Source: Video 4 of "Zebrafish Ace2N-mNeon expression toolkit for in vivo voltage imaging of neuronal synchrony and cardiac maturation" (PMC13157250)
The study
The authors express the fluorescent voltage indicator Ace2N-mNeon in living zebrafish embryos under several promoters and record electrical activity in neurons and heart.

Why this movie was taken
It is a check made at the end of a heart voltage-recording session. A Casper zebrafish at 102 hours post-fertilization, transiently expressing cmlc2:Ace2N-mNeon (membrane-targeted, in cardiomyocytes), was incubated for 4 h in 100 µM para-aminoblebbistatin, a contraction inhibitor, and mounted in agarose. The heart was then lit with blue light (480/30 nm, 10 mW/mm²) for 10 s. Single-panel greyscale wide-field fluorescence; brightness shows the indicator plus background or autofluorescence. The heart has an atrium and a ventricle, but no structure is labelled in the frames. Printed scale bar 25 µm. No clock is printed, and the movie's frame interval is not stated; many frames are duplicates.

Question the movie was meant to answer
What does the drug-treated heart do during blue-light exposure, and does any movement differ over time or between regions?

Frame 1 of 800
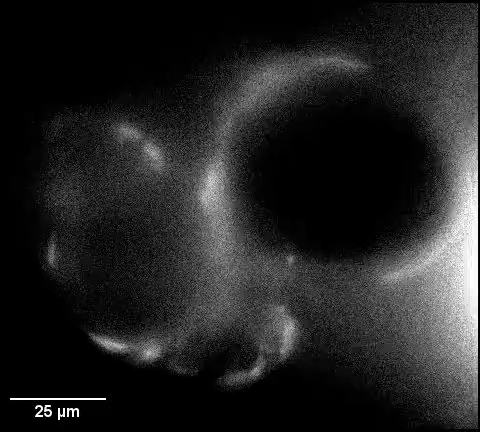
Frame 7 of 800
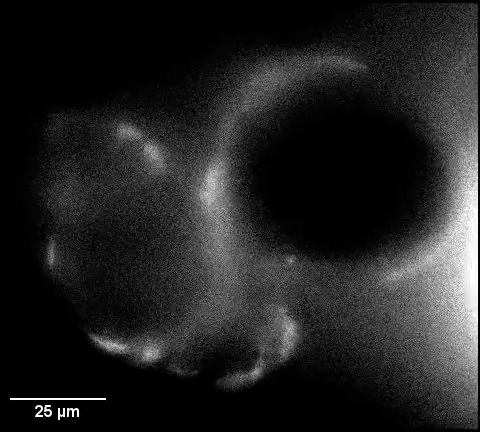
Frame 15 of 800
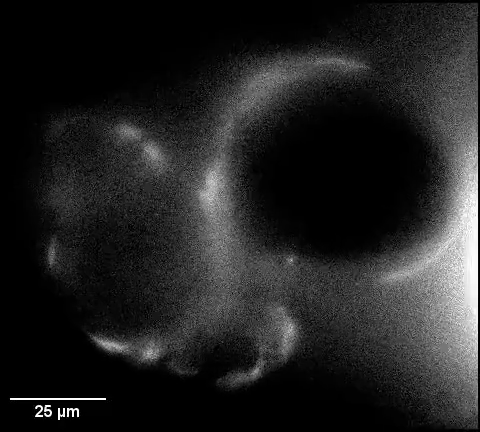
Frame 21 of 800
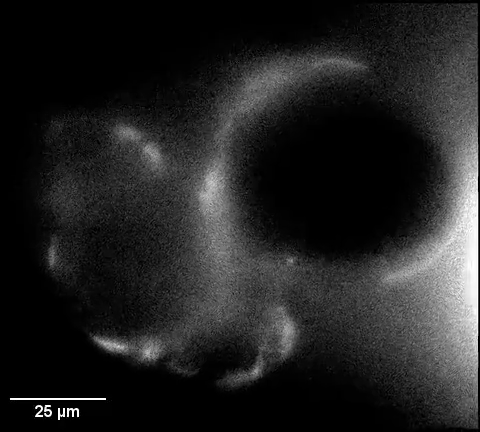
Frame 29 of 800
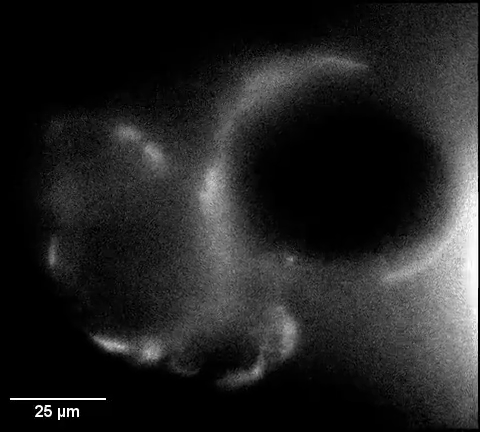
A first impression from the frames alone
Part of the ventricle brightens while neighbouring structures fade under the same light. Seen: between beats the ventricular interior gains about half and the fold-side wall about a third, while the arc, opposite wall and yolk fade. The kymograph interior also becomes brighter. A lamp change cannot do this. The gain is far larger than the 5-11% ventricular voltage dips, so a resting-potential shift alone is a poor explanation. Guesses: slow focus or tissue displacement, fewer light-absorbing red cells in the ventricle, a fluorescent drug photoproduct retained in muscle, flavin or indicator photophysics. A drug photoproduct would link this brightening to the returning force.

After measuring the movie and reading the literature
Diffuse glow builds up across the restarting ventricle
In one drug-stilled zebrafish heart lit with blue light, a smooth haze of extra fluorescence built up over the lower ventricle within a few seconds while the atrial wall and yolk side dimmed; the haze is not mainly the voltage sensor in the sharply focused muscle wall, and its cause cannot be settled from this movie.

The cause of this brightening is untested: the paper has one blue-lit heart of this age, with no undrugged, non-expressing or reference-dye control.

What is seen is firm. The drug-stilled 102-hpf heart restarts under blue light, and a glow builds up in the lower ventricle and the ring at the fold. At matched phase the interior rises from about 24 to 37 grey levels over 28 beats; the last 10 of 10 beats exceed the first three there, and 10 of 10 fall below them in the atrial arc, left and top walls and yolk side. The upper interior does not gain. Dark pixels are clipped, so percentages are inflated.

The gain is not what the first reader supposed. It adds about 13-20 grey levels over dim and bright structures alike. The sharply focused lower wall and fold keep slopes of 0.92-0.96, a slight loss. Brighter membrane indicator would have raised them. One point cuts the other way: the arc and top wall lose more (0.72, 0.81), so a small true gain masked by bleaching remains possible.

The gain also does not track force. It is 73% complete at frame 239, when stroke is 36% of its final size. Outline and sharpness hardly change, although axial movement cannot be measured.

None of the three other movies shows it. Two are younger hearts under the same stated drug and light, so a general indicator or drug effect is unlikely, but stage is confounded with this.

Less absorbing blood after pumping restarts is my favoured cause, at only 30%. An early dark patch fills in. But a texture test that detects implanted granules of 10% contrast finds no moving cells, the atrial lumen does not lighten, and additive light is not the simple signature of a lifted absorber. I withdraw one argument: the dimming after the first atrial beat scales like a voltage dip, affects walls too and needs no filling. Light-made fluorescence and out-of-plane displacement stand at 25% each; against the former, the drug is reported non-fluorescent with stable absorption at 480 nm.

The source paper plots only dim-light traces, corrected with a rolling mean that would hide such a trend. The nearest paper opened concerns blood absorption altering GFP brightness in mouse cortex. What remains new is a single example in a restarting larval ventricle, useful mainly as a warning against reading slow fluorescence baselines as membrane voltage.

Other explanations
Light-made fluorescence in tissue or lumen (drug product, flavin), about 25%. For: saturating rise, tau near the yolk-side fade, gain before full force. Against: absent in 2 of 2 younger hearts with the same stated light and drug; drug reported non-fluorescent and its absorption stable at 480 nm; arc does not gain. Untested directly.
Out-of-plane displacement of walls or trabeculae, about 25%. For: wide-field single plane, systole also brightens the interior, 1-2 px late drift, overall stroke correlation 0.56. Against: near-fixed outline, preserved sharpness, slow/beat map correlation 0.16, gain leads stroke. Axial movement cannot be measured.
Indicator photophysics or resting potential, about 10%. For: sharp parts fade less in ventricle than arc. Against: their slopes stay below 1; Videos 2-3 do not brighten.
Lamp, display or coding, about 5%. Against: opposite signs side by side over 28 beats. Other or mixed, about 5%.

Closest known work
PMC12119086 (opened, passages): blood absorption changes apparent GFP brightness in mouse cortex. Same kind: optical, non-indicator brightness change. Differs: brain vessels, no heart or restart; its mechanism is not proved here.
PMC4886532 (opened): para-aminoblebbistatin is non-fluorescent, its absorption little changed by 480 nm light, and it cuts zebrafish circulation within 3 h. Same drug; no heart brightening reported in the passages read.
PMC11118826 (opened, passages): zebrafish hearts stopped with the same drug; ratiometric sensors used because single-colour signals suffer motion artefacts. No light-driven restart or slow baseline in passages read.
PMC6828978: search result only, not opened.
Left as new: one example of a slow regional haze gain during blue-light restart of one larval ventricle.

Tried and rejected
Lamp change, saturation, gross defocus, phase mixing, wall-specific gain. My own earlier support for blood, the dimming after the first atrial beat, is withdrawn: a voltage dip explains it equally. Delayed yolk fade (t0 15 +- 2 frames) hinted at moving blood but improves the fit little and early frames are coding-affected. Atrial-rim brightening vanished in phase-matched profiles. The texture test for moving cells, now with an implanted positive control, was negative down to about 10% contrast. Searches found no report of this brightening.

